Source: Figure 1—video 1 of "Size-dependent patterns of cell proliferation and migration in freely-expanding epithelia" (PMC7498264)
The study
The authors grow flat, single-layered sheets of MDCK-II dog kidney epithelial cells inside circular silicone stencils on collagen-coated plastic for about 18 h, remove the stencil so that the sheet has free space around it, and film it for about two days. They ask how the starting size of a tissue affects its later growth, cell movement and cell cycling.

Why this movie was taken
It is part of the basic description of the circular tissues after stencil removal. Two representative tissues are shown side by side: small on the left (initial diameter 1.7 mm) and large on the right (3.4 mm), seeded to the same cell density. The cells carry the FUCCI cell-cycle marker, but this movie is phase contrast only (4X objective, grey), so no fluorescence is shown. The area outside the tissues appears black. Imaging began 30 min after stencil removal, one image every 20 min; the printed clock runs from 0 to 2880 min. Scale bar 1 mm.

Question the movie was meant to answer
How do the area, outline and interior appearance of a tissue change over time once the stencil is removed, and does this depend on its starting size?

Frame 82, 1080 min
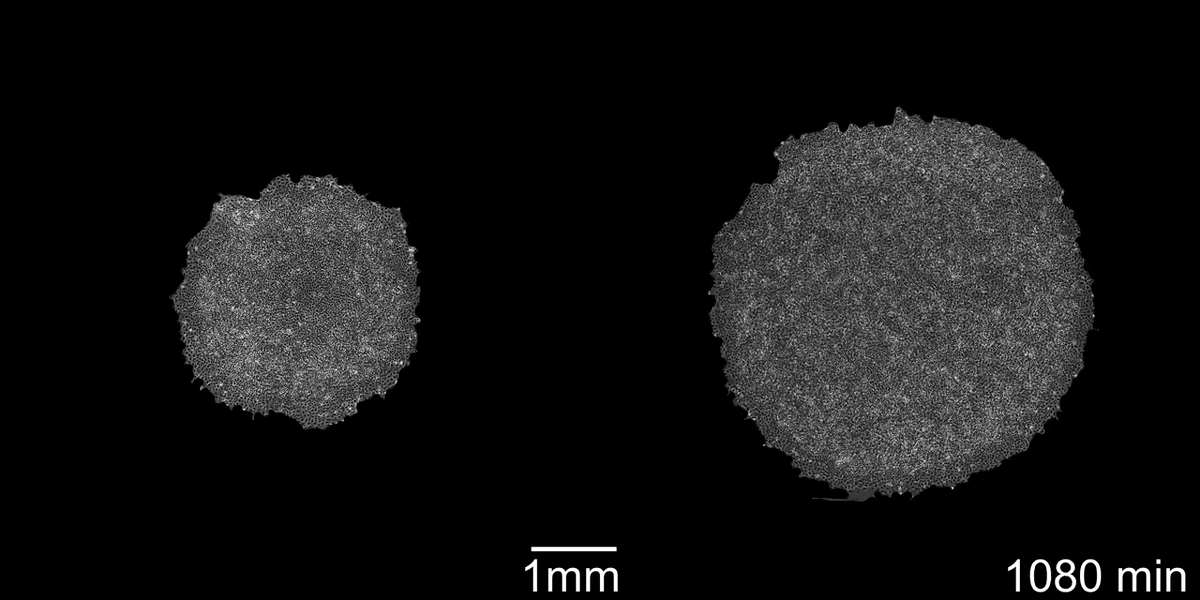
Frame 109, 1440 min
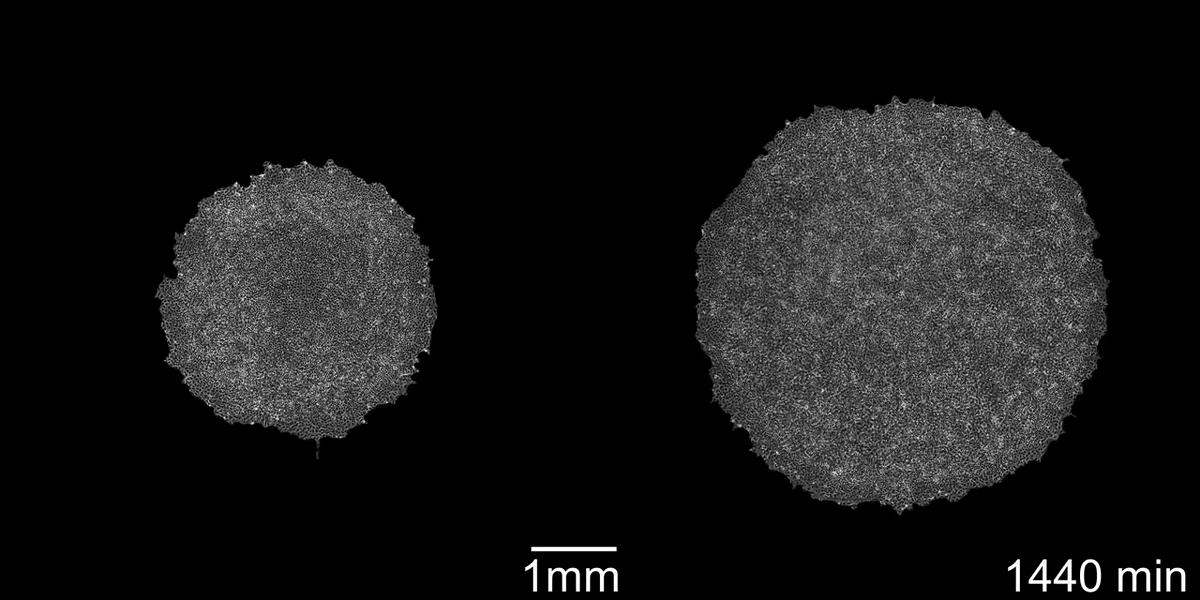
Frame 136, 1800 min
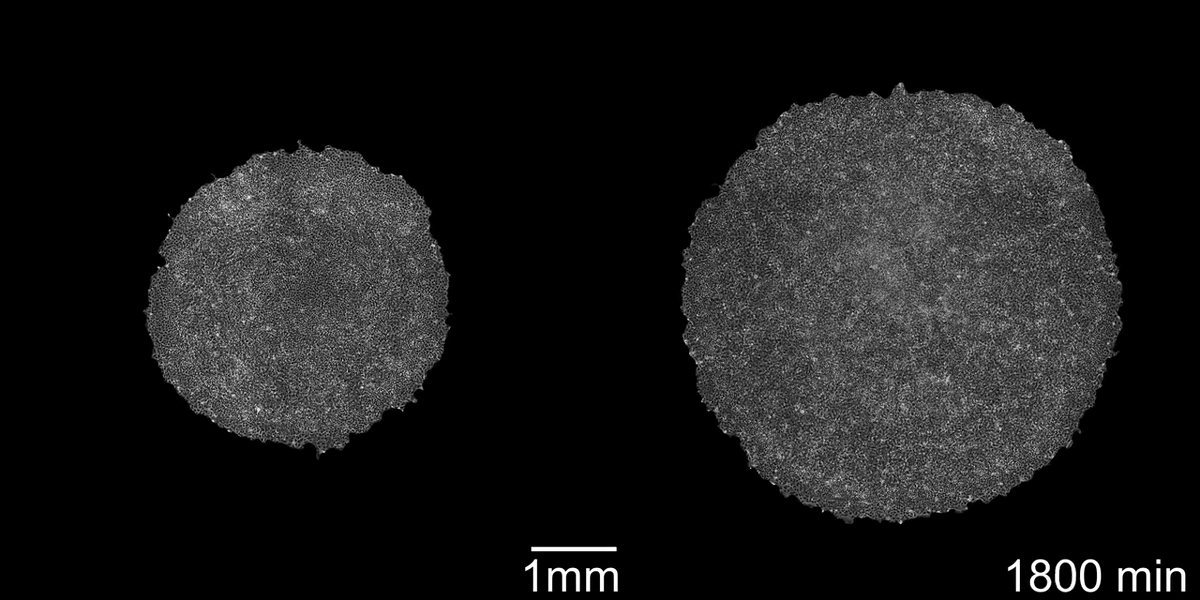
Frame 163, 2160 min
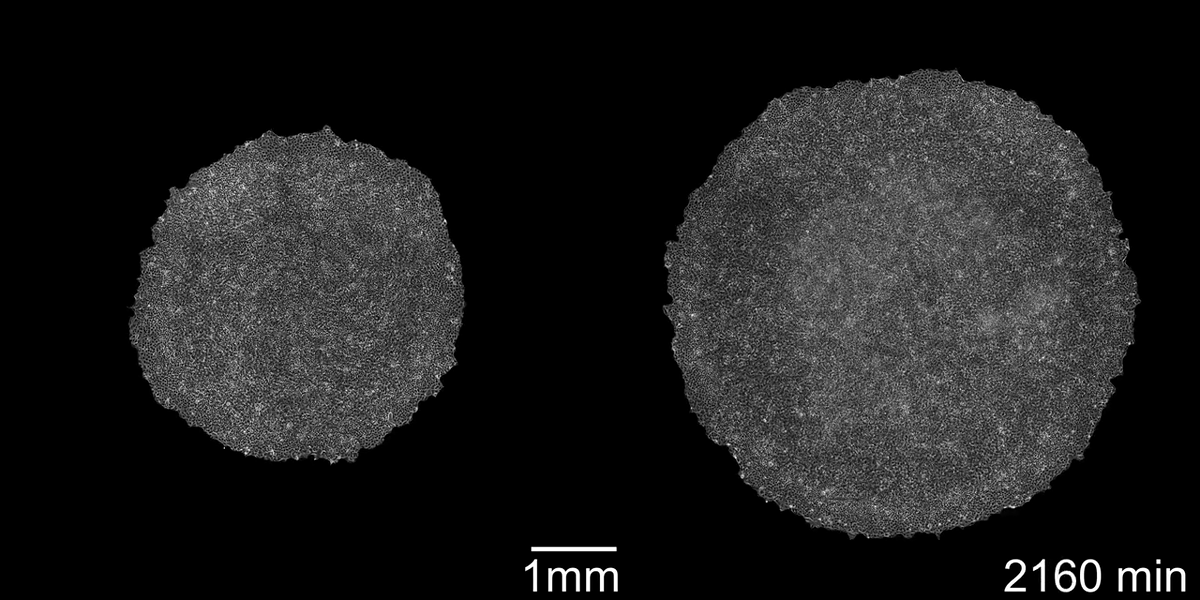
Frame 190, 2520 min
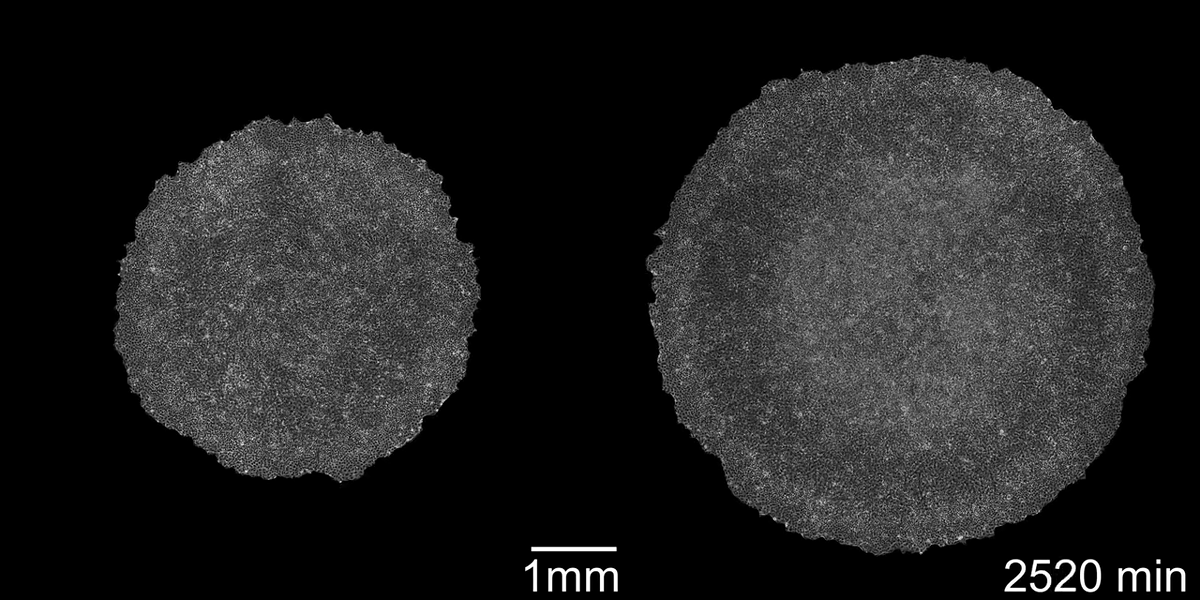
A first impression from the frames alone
A millimetre-scale clockwise vortex appears, peaks and winds down in an unconfined sheet with no reversal. Seen, with motion values from the earlier notes: weak tangential drift starts around 1080 min, reaches about 20 µm/h near 1800 min and fades to 5-6 µm/h by 2880 min. Cells outside it still move outward without consistent rotation. Known: coherent rotation of confined MDCK discs is usually limited to far smaller discs (work cited in the earlier summary). Inference: radial expansion first stretches and fluidises the core. When its outward flow fades, neighbours can align crawling direction, with the outward-moving ring as a soft boundary. Later crowding damps the swirl.

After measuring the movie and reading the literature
Swirl in small cell sheet: already reported
The middle of the one small, freely spreading kidney-cell sheet in this movie does turn clockwise as a millimetre-scale swirl that grows, peaks at about 30 hours and fades, but this is a headline result of the paper, and another of its videos tracks this very tissue.

No experiment here tests a cause, so only the motion and its timing are shown. The core of the one small sheet in this movie does rotate. After removing repeated frames and checking the velocity method on a synthetic rotation, clockwise speed at 0.25-0.5 mm from the centre rises from about 4 µm/h in the first hours to 20 at 1620-1800 min and falls to 6 by the end. The swirl widens with age. Averaged over the core, 16 of 16 time bins are clockwise. Cells beyond about 1.3 mm move outward with almost no rotation.

It is not a camera effect: after 360 min the margin barely turns, and the large tissue beside it has no net central rotation. That tissue may hold a weak off-centre swirl (6.5-7.2 µm/h), which I could not separate from chance. The fluorescence movie of the same tissue agrees. Among independent tissues, 2 of 2 small discs rotate and wind down, 1 of 2 large discs has a strong vortex, and 2 of 2 ellipses swirl only late without winding down. Directions differ, as in the paper's 68 tissues.

The first reader's sequence is right for this tissue: the core stretches faster than division should fill it, then outflow collapses from about 19 to 2 µm/h while rotation more than triples. Later damping by crowding fits the paper's density and cell-cycle curves, as correlation. That fading outflow or a soft outer boundary causes the swirl is untested. The authors propose a bulk instability independent of the edge, and say it does not explain the low-density link.

Nothing central is new. The abstract names the vortex; Figure 3 and its supplements plot its growth, size, peak and decay, and Figure 6B its rise and fall. Figure 3-video 1 tracks this tissue: outlines match at 0.99 at four times. The published displacement, about 19 µm/h, agrees with my speed. The nearest other work, free T84 colonies, rotates at far smaller size.

One possible addition, that direction is fixed in the first hours, did not hold up as a rule: 2 of 4 tissues, with 0 of 2 ellipses, and an early clockwise drift of both margins weakens the main case. The scale bar of Figure 3-video 1 appears about 1.6 times too short. Overall: a correct observation, a partly supported explanation, already in the paper.

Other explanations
1. Whole-field rotation or registration error. Against: after 360 min the margin barely turns while the core reaches 18-20 µm/h, and the large tissue does not turn. For, in the first 360 min only: both margins drift clockwise at 2.2-2.9 µm/h. Under 0.01 for the main vortex; perhaps 0.3 as a contributor to the earliest bias.

2. Compression or repeated-frame artefact. Against: repeats removed; fluorescence agrees. Under 0.01.

3. Intrinsic cell chirality. For: 2 of 2 small discs clockwise. Against: 1 large disc and 2 of 2 ellipses counter-clockwise; the paper reports about half of 68 tissues each way (its 51.5% and 49.5% add to 101). About 0.03.

4. Outward-moving ring as a soft boundary (first reader). For: the swirl stops where outward flow is strong. Against: off-centre vortices in large tissues follow low density. Untested; about 0.2.

5. Amplified early angular momentum from seeding. For: early bias of the final sign in 2 of 4 tissues. Against: 0 of 2 ellipses show it significantly. About 0.2 as the chooser of direction; it does not compete as the driver.

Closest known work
Nearest: PMC7498264 (source paper, opened; text, all listed figures and the form). Same tissue, vortex, radius, time course, peak and decay, low-density link, plus a polar-fluid model over many tissues (n = 16 small; handedness in 68). What is left as new: at most the early sign of rotation and the late swirl in ellipses, neither established.

PMC9943890 (passages opened): free T84 colonies rotate persistently with either handedness, but are tens of micrometres wide, with faster outer cells, and stop as they grow. It summarises confined MDCK work: synchronised rotation only at 100-200 µm diameter, transient vortices in larger regions.

PMC9276766 (searched for rotation words only): same assay, collisions of tissues; no vortex-flow passage found.

PMC4686989 (abstract opening only): model, polarisation aligning with velocity gives coherent rotation in confined geometry.

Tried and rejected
Rigid rotation of the field after 360 min: rejected. Counting Fig 3-video 1 and Fig 5-video 1 as replicates: rejected, same tissues. Absolute speeds from Fig 3-video 1 (about 30 µm/h): rejected, its bar conflicts with the main movie. Onset at 1080 min: rejected. A general clockwise preference: rejected. 'Direction is set early' as a general rule: not supported, 2 of 4 tissues. My first off-centre search missed the known central vortex because of a sector-counting bug, so it was discarded; the repaired search finds that vortex and was used. Automatic bar detection failed in a check for two movies and was repaired in a check. I did not count cells.

